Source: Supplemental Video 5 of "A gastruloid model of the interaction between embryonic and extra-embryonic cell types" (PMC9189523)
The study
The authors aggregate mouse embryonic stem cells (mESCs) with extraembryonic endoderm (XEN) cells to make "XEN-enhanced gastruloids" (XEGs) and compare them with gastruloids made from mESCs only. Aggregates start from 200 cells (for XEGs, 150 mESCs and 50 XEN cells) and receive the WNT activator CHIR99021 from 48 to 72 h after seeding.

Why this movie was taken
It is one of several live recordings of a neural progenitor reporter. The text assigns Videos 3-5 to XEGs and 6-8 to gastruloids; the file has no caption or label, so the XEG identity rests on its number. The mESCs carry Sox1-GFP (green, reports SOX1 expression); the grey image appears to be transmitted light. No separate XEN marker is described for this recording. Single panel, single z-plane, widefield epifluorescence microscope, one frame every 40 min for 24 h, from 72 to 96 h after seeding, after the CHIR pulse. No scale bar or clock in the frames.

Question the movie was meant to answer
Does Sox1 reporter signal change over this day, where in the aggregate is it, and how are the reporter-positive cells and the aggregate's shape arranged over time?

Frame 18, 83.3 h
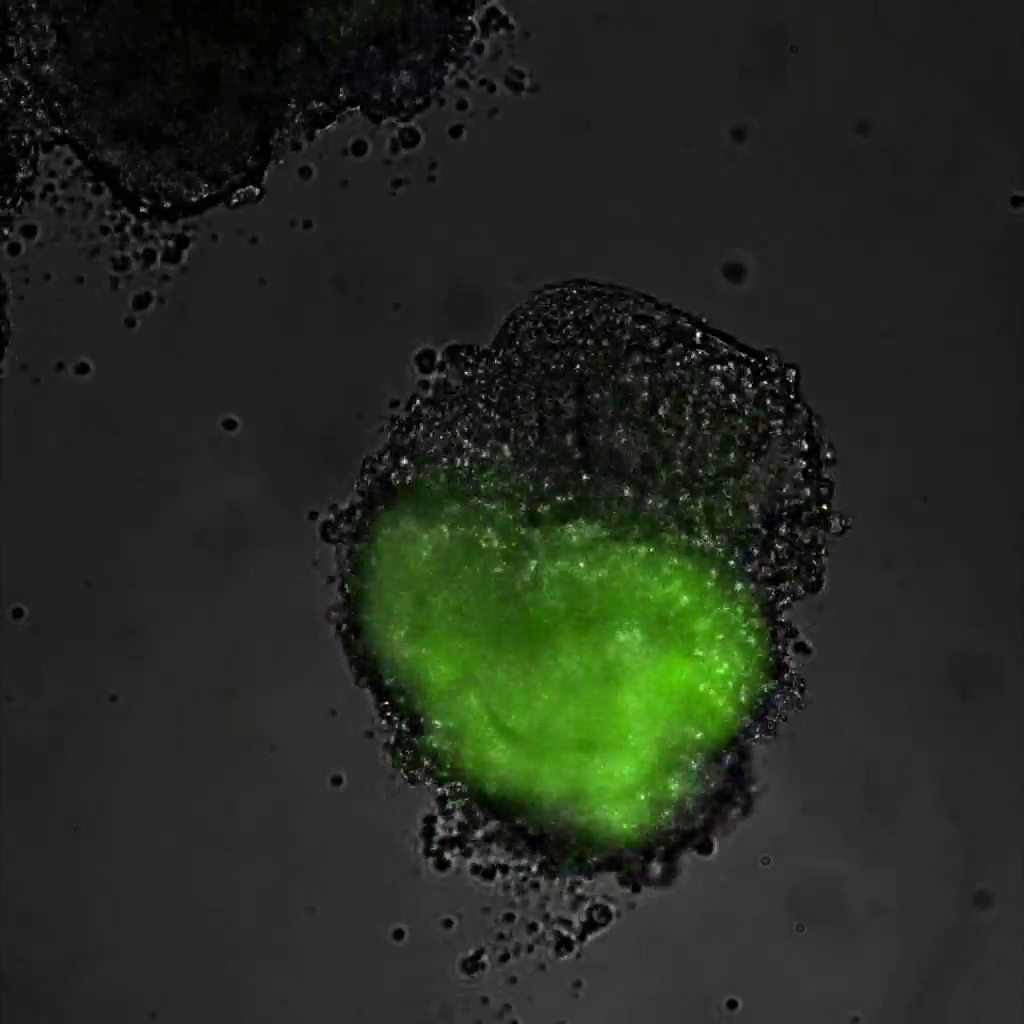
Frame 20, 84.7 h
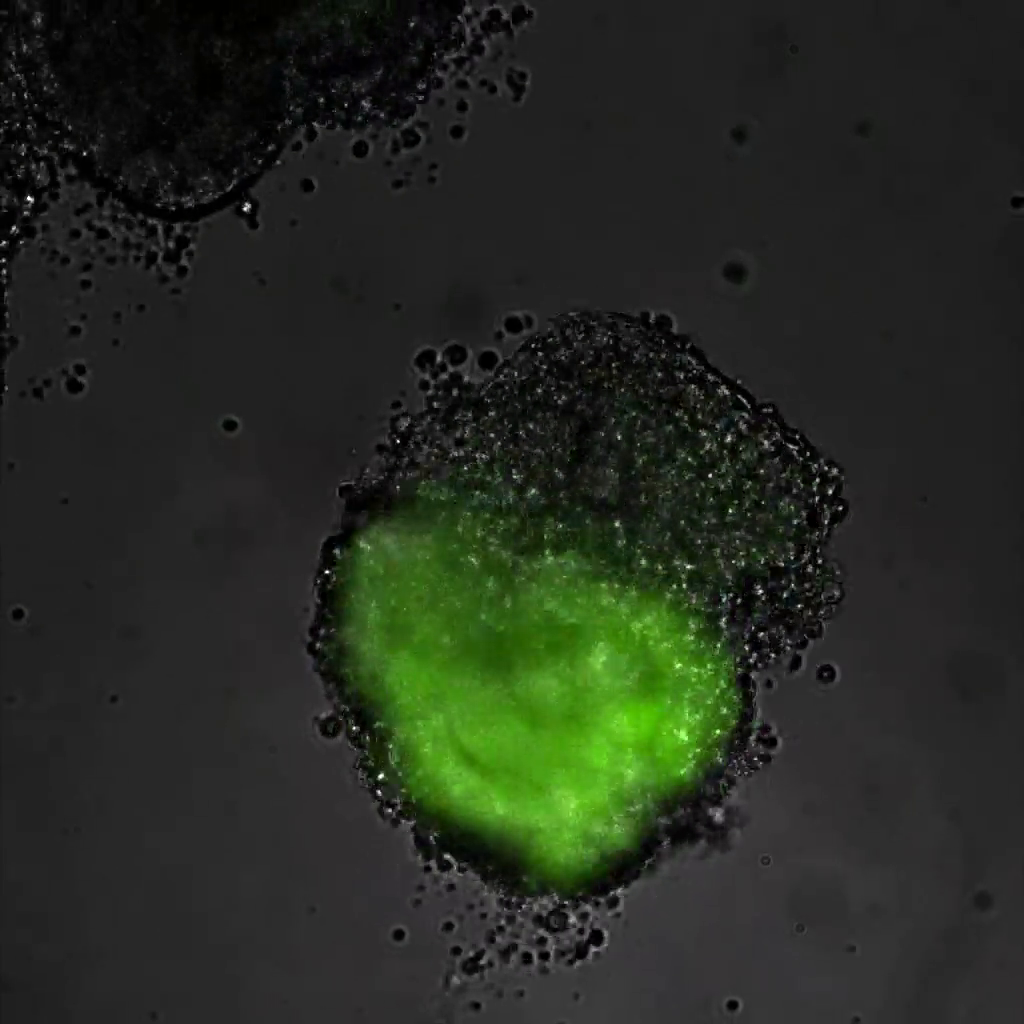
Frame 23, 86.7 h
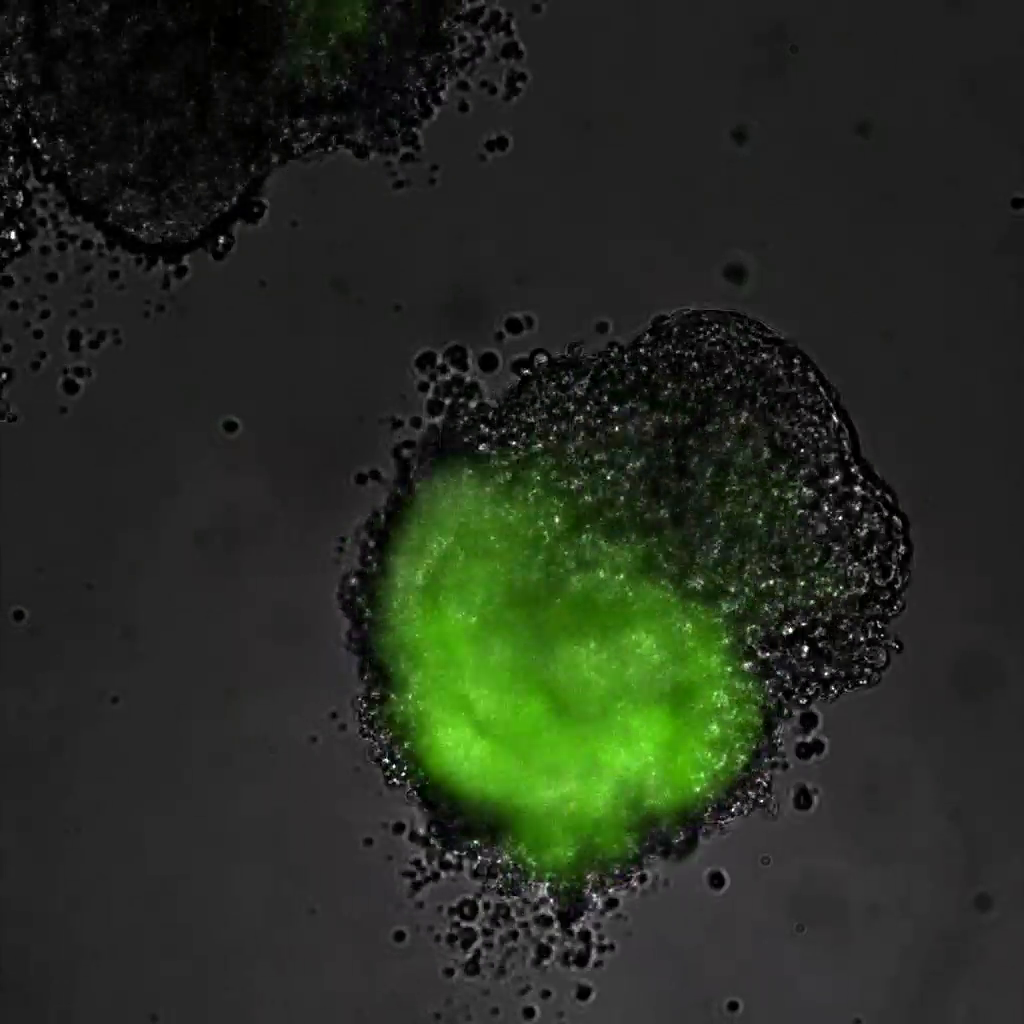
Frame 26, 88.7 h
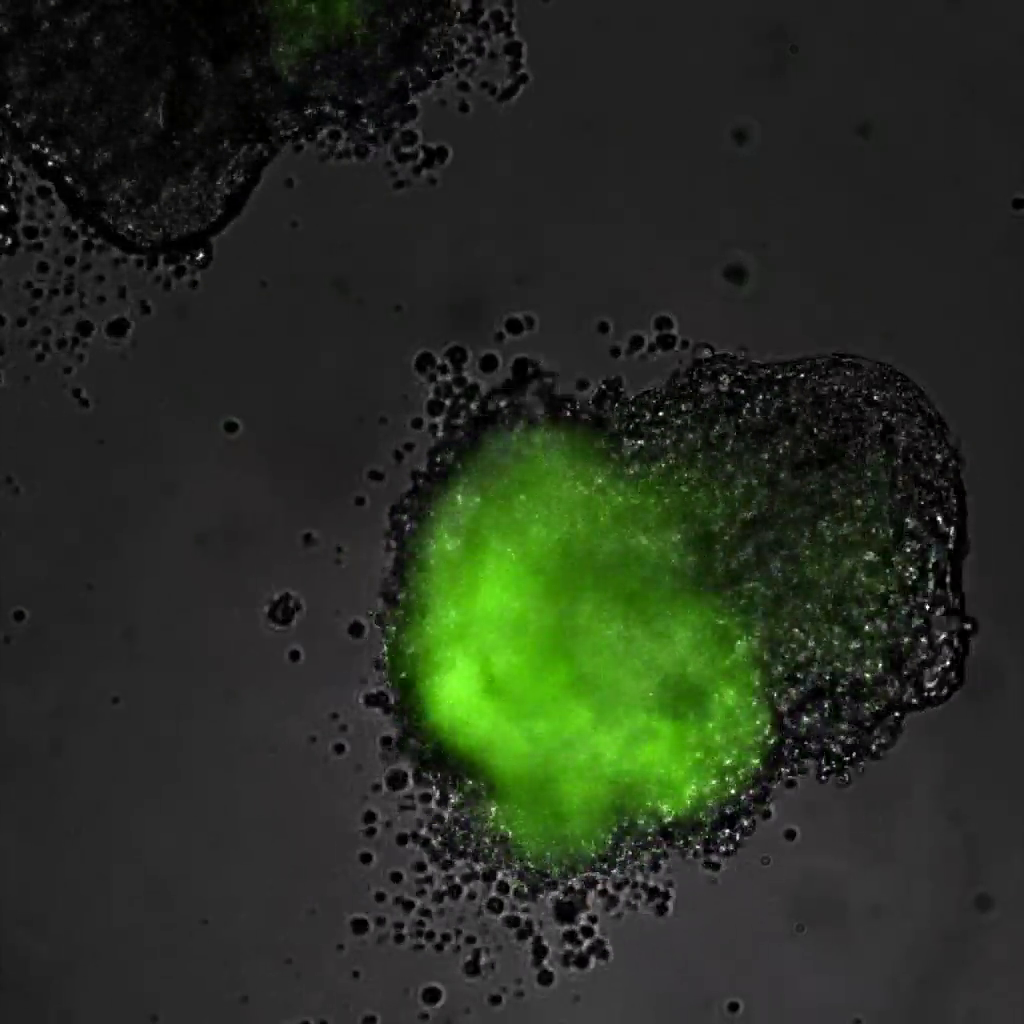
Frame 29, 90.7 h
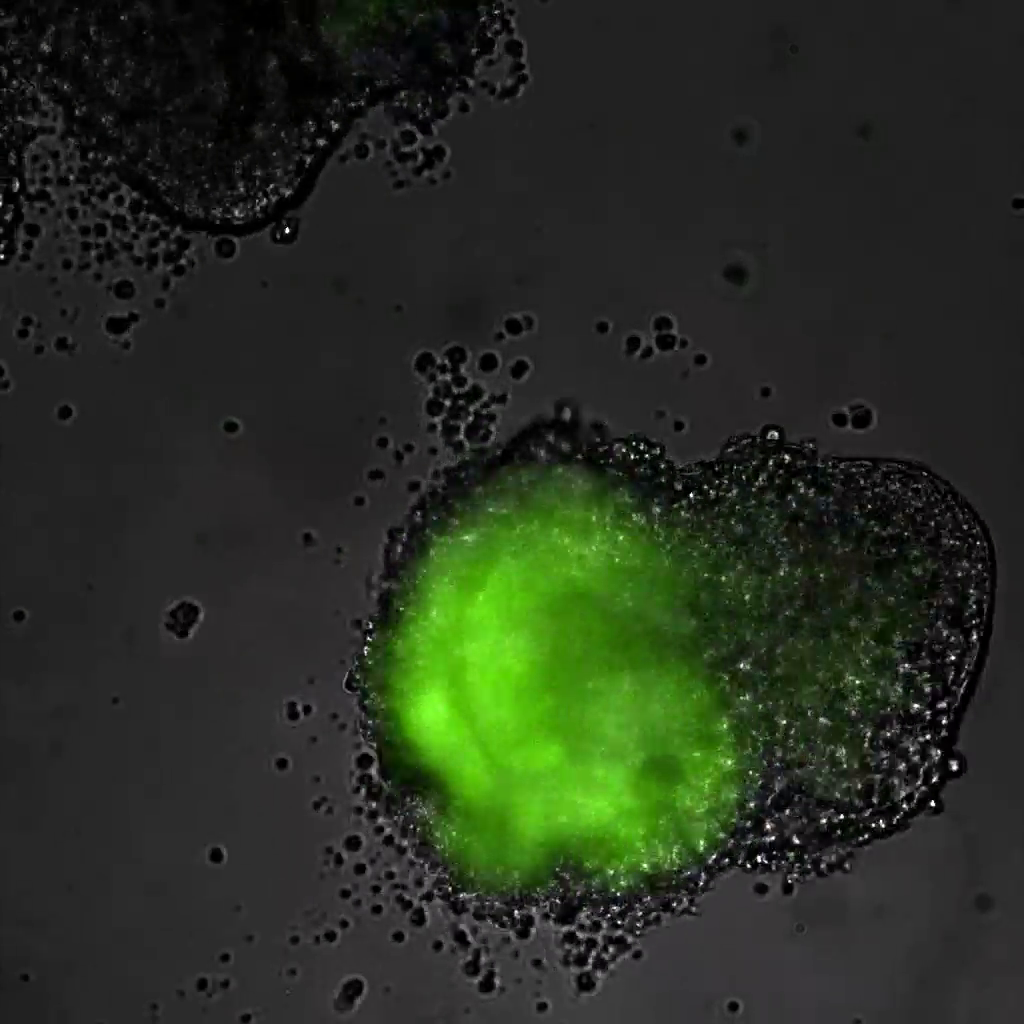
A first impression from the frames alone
A fold-like line persists within the neural tissue for about 12 h, possibly one cleft or slit lumen. A short dark line appears in the Sox1-positive tissue at 83.3-84.7 h and blurs around 86.7 h. A longer line is clear from about 90 h to the end, on the same flank beside the brightest tissue. It keeps its place in the domain while the aggregate turns both ways, so it behaves like a tissue structure. Whether the early and late lines are the same structure is inferred from position. SOX1-positive neuroepithelium is known to polarise and form lumens, and XEN-derived matrix could favour this. A crease between two lobes is the main alternative.

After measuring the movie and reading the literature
Slit in neural tissue, probably the known lumen
In one aggregate a thin dark slit appears inside the glowing neural tissue and turns with it; it is probably the narrow cavity the paper already describes for such aggregates, although nothing in this movie proves that it is a cavity.

The decisive tests cannot be run here: no movie has an apical marker or a z-stack. The structure is seen; its identity as a lumen is inferred.

Polarised neural progenitors line up around a cavity, and when two layers press together the cavity looks like a slit. Is a faint dark line in one Sox1-GFP aggregate such a slit, and is it news?

The line is real. Against 60 equally fitted paths in the same green tissue, it was darker than both flanks at P 0.05 or better in 17 of 20 frames from 18 to 37. It is not distinct in frames 16-17, fades in frames 22-23 and is weak in 27. From frame 30 to the end it dips 9-13%, with no comparison path as deep. My hand-placed ends make these P values optimistic. The arc runs parallel to the outer edge, and clipping is negligible.

Early and late lines are probably one structure. Optical flow from frame 20 ends about 5 px from the late line, while points starting 25-60 px away end about 48-59 px off. It was 33 px off at frame 25, during recovery from the fade, so this is support and not proof. In 6 of 6 frames measured, the line's mean depth is 65-79 px inside the green edge while its angle swings by about 40 degrees and partly back.

Similar lines occur in the two other XEG movies: Video 4 has a green loop around a slit, beyond every comparison path in 3 of 4 frames, and Video 3 shows dark lines by eye. None of three gastruloid movies shows an enclosed slit by eye; Video 6 has a broad gap that opens sideways, as a crease would. A generic ridge detector did not discriminate, so this contrast is unmeasured.

The source paper supplies the likely explanation: columnar epithelia around lumina, opening and merging at 48-72 h, extending as SOX1 comes on in Videos 3-5, with unorganised SOX1 cells in gastruloids. Figure 1d shows ZO-1 and aPKC along a slit; Figure 1e has arrows on dark lines in a live XEG. Neuroepithelial cysts with lumens are known elsewhere (PMC3554725). Only the record of this single line is left as new.

I put a slit lumen at 0.7 and a crease or basal fold at 0.22. First appearance at 83 h could mean late opening, but roll, focus or newly glowing flanks would look the same. This is a sound sighting of a kind of structure already reported.

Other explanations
(1) Crease between lobes, or a basal fold between layers: about 0.22. For: Fig 1c shows folded SOX2 strips, which must also have basal interfaces; the domain is lobed. Against: no mouth to the outside seen, GFP on both flanks, constant depth; the lobe gap in Video 6 is broad, GFP-negative and open sideways. A z-stack would be needed; it does not exist. (2) Early and late lines are different structures: about 0.2, compatible with either identity. For: frames 22-23 without a dip, flow 33 px off at frame 25. Against: flow returns to about 5 px. (3) Imaging artefact: under 0.05; it moves with tissue, clipping is negligible. (4) For TIMING only, about 0.5: roll, focus or the flanks lighting up reveals an existing slit; a single plane cannot decide.

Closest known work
Nearest: PMC9189523 (source, opened in passages plus Fig 1): same system, same kind of line and lumen; lumen opening dated to 48-72 h. Left as new: only the record of one such line in Video 5 from 83 h. PMC3554725 (opened in part): human ES clusters in Matrigel form polarised neuroepithelial cysts with a single lumen within 24 h; differs in species, added matrix, cyst form. PMC11469962 (abstract plus a word search for 'lumen', 'time-lapse', 'XEN' that returned no match): human RA-gastruloids with a neural tube. PMC12717004 and PMC9534772 (abstracts only): embryo models with neural tubes.

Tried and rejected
Against my reading or uninformative: a generic ridge detector found dark and bright ridges of similar length, also in early frames and in gastruloids, so it does not separate the line from texture (output truncated, Video 7 partial, Video 8 missing). No dip at frames 22-23, P 0.08 at frame 27, P 0.07 and a coarse GFP dip of -2.9% in Video 4 frame 31, no coarse GFP dip in frames 22-26. Flow lost the line by 33 px at frame 25. A round dark spot lies in the same domain and is unexplained, so the line is not the only dark feature. First null model crashed and was rewritten (a check -> 31). GFP and transmitted light separate only coarsely by colour. Absence in Videos 6-8 is by eye; those GFP domains are smaller and speckled, and Video 7 leaves the field. Video 3 is 277 px and was not measured.

